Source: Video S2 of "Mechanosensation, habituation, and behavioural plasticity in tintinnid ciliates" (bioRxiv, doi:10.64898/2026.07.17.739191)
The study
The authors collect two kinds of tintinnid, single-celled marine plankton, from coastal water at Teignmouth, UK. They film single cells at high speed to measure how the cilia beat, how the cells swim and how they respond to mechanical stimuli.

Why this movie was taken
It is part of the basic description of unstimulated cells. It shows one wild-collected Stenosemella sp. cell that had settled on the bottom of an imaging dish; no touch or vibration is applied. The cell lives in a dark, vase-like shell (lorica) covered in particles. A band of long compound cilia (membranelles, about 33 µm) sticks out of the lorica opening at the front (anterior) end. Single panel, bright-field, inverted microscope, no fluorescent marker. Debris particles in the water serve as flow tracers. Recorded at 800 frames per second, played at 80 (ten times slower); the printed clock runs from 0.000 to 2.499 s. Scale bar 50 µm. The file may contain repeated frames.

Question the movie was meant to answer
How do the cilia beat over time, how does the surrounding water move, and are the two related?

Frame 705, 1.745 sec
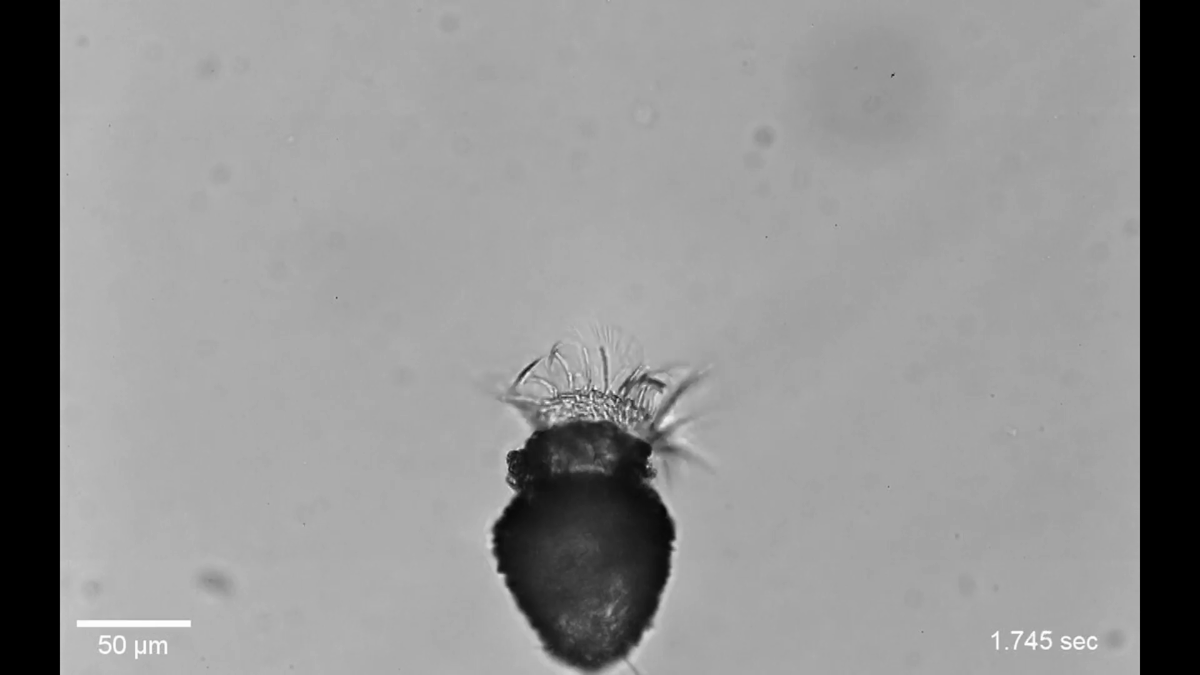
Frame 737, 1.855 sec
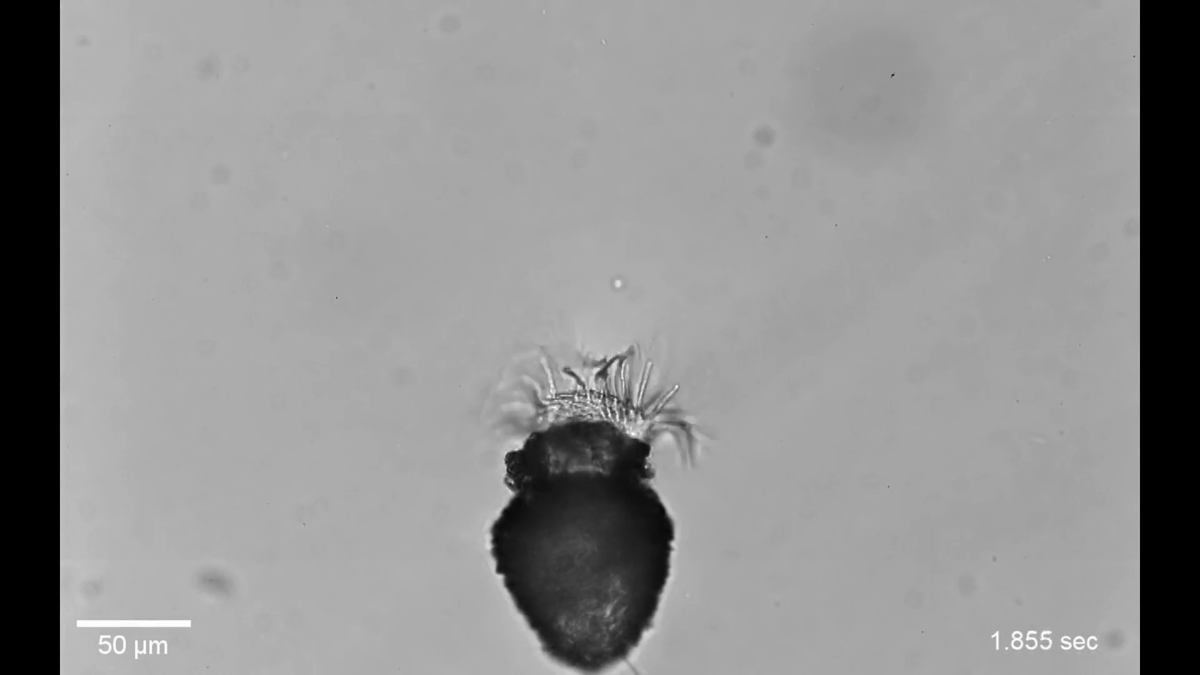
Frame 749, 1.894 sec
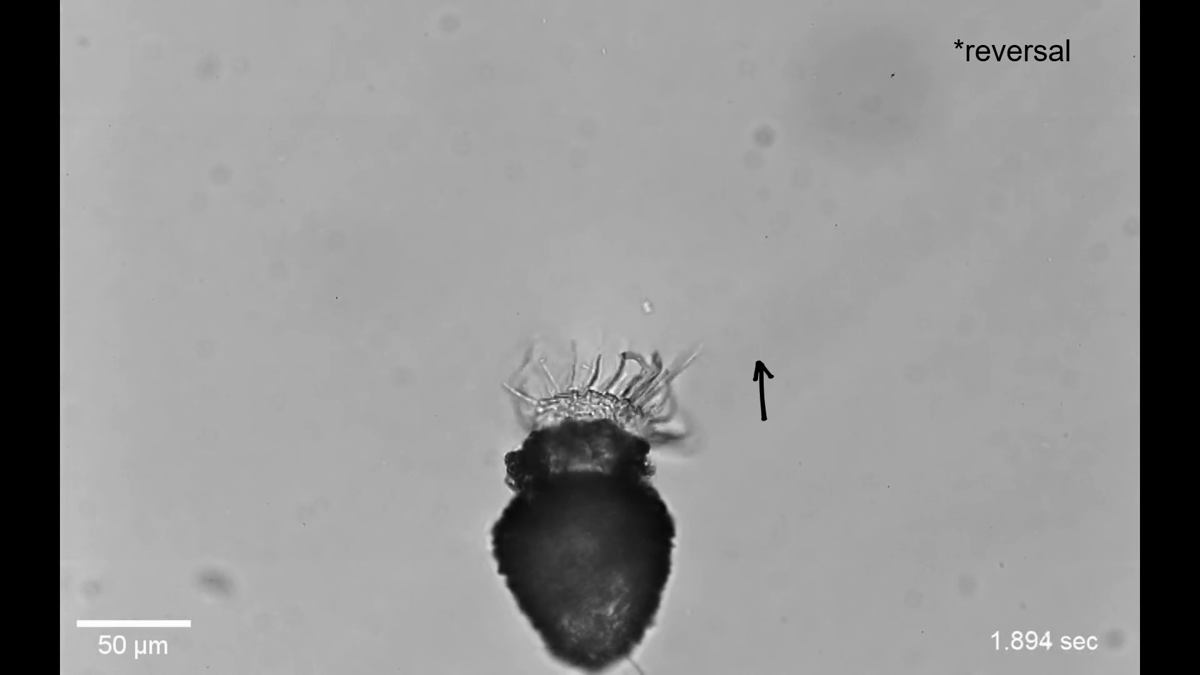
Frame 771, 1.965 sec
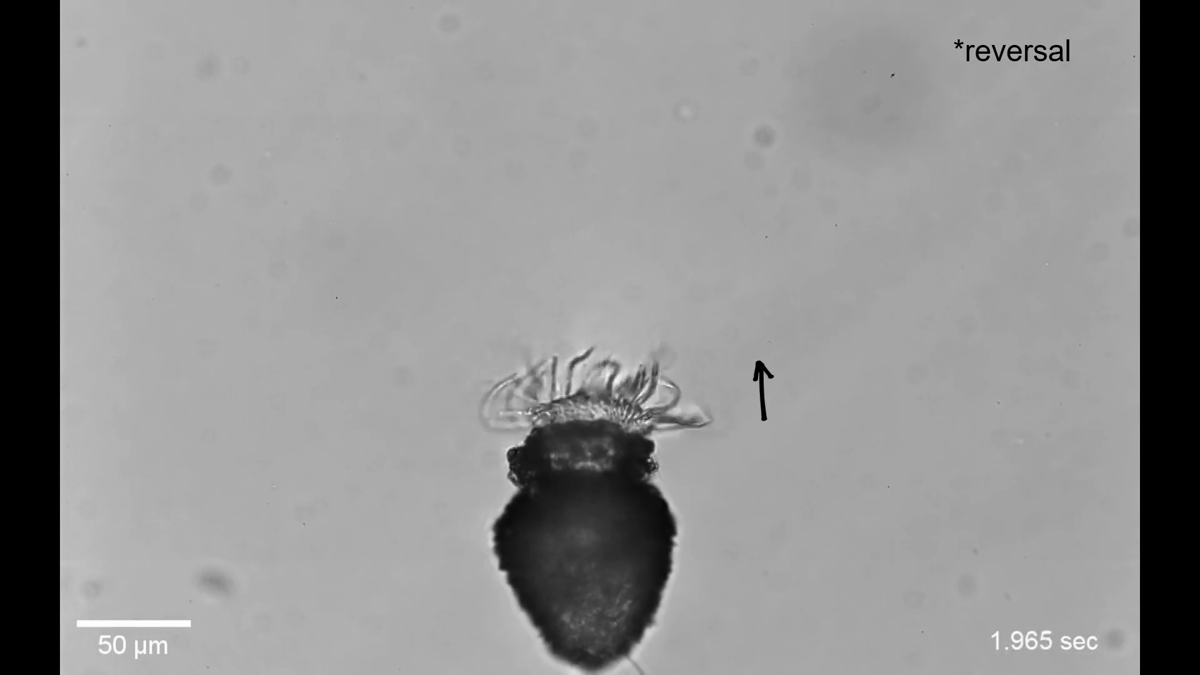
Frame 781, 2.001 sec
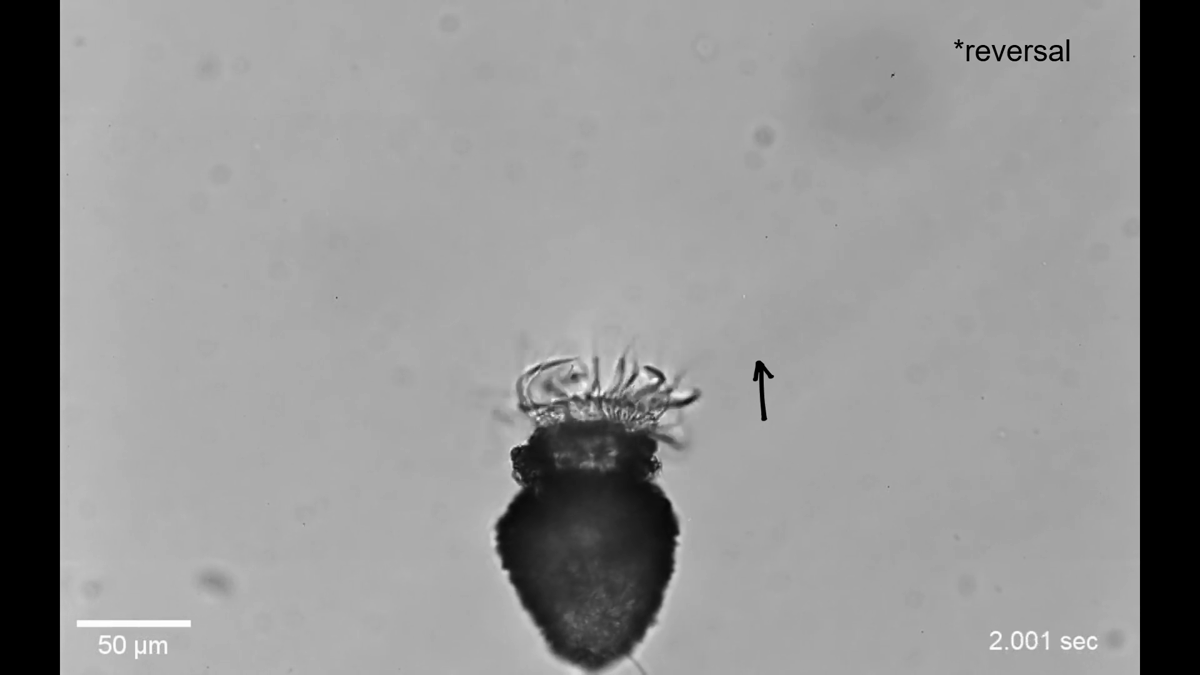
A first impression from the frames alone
Reversal couples a new stroke shape to a sudden rise in beat rate, from about 31 to 46-48 Hz. Seen: graded, one-way folds give way within a beat to loops and upturned hooks, and posture recurrence shortens from about 32 ms to about 22 ms. The rate rises without a visible arrest. The cell therefore appears to have at least two distinct beating states. Known: calcium alters stroke direction and beat rate in other ciliates. Inference: a fast electrical and calcium signal probably sets both here, but neither was measured.

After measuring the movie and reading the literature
Cilia beat faster when their stroke reverses
When this shelled plankton cell reverses its ciliary stroke, the visible band of cilia jumps from 31 to about 45 beats per second and slows back over half a second, as the source paper already reports and plots.

What could not be tested comes first: the cause. Nothing electrical or chemical was measured, single blades were not tracked, and this movie holds one reversal of one cell.

A tintinnid swims and feeds with a crown of compound cilia. Here a settled Stenosemella beats normally for almost 1.9 s and then, untouched, reverses its stroke. The first reader saw blade shapes change within a beat and inferred a rise from about 31 to 46-48 Hz.

The pixels bear this out in 1 of 1 reversal. The file drops camera frames unevenly, so I read the printed clock on every decoded frame. Normal beating is steady at 31.25 +/- 0.40 Hz. The rate is 45.5-46 Hz by 1.90-1.925 s, then slides to about 30 Hz by 2.45 s, with a time constant near 0.26 s. Similarity to normal-beat frames falls from 0.80 to 0.18 within 16 ms. No arrest is resolved.

The reader's refuter was that different blades taking similar shapes could mimic a faster beat. In narrow strips at the blade bases, 14 of 15 jump to 41-47.5 Hz; one gives 24.5 Hz. Strips higher up are noisier, with 2 of 15 and 3 of 15 below 39 Hz, and some lock to the second harmonic in normal beating. Overall this speaks against the refuter.

The shape change is visible in 3 of 3 other movies. The rate rise repeats in the one where it could be measured: Schmidingerella in Video S1 goes from 36-37 to 49 Hz and back.

Two corrections. The 46-48 Hz value holds only for the first few beats. And 'two distinct states' is only half right: shape switches, but rate relaxes smoothly, although the paper's Fig. S4A shows two dense clouds for touched Schmidingerella.

The finding is in the source paper. Its text gives 31 to a maximum of 42 Hz over 5 Stenosemella reversals. Fig. S1C plots it for the Stenosemella of this movie. Figs 1G, 2, 3, S2 and S3 show the same in both species. It also proposes depolarisation and calcium, in line with Paramecium.

One leftover was tested. In both spontaneous reversals measured, the rate returned before whole-image shape did. But this cell tilts, S1 shifts, a side crop in S1 recovers earlier, and the paper's touched Stenosemella does not show that order. I do not claim it. Low interest: correct, and already published.

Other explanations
1. The 22 ms recurrence comes from different blades adopting similar shapes (the reader's refuter). For: harmonics near 61 Hz show that some pixels see two crossings per beat. Against: 14 of 15 base strips jump, and the peak slides from 46 to 30 Hz, which a harmonic would not. Single blades were not tracked, so this is a strip test. 0.03.
2. Uneven or repeated frames. Two repeated clock readings exist. Against: true times were used and normal beating is steady. 0.01.
3. Tilt or drift. The lorica moves 2-6 pixels after the reversal and the ring looks tilted at the end. It cannot create the rate change (0.01), but probably contributes to the low late shape score (0.6).
4. Less drag in the reversed stroke raises the rate passively. For: not excluded as a contributor. Against: the rate falls to about 35 Hz while still labelled reversed. As sole cause 0.1.

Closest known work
Source preprint 10.64898/2026.07.17.739191 (opened, with supplement): nearest. Same movie, same claim; its mean peak of 42 Hz over 5 reversals is slightly lower than mine for one. Nothing in the candidate is left as new. PMC4588038 (opened), Paramecium review: calcium reverses the stroke, and membrane potential controls beat rate and form; different ciliate. PMC9946239 (opened), Paramecium action-potential model: calcium triggers reversal; not a tintinnid. PMC7017328 (opening only): Stentor oral-band flows during regeneration. Favella recordings (source reference 52): not opened, known only through the source paper.

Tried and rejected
Windows of 0.05 s hold only 7-8 frames and give no reliable peak during the switch, so onset order along the band cannot be judged. Removing slow static changes did not rescue the late shape match here (0.18), but tilt also changes the moving pattern, so no intermediate stroke is claimed. Rates in S3 and S4 were not attempted (sampling limit near 25 Hz in S4). Single-blade tracking was not done.

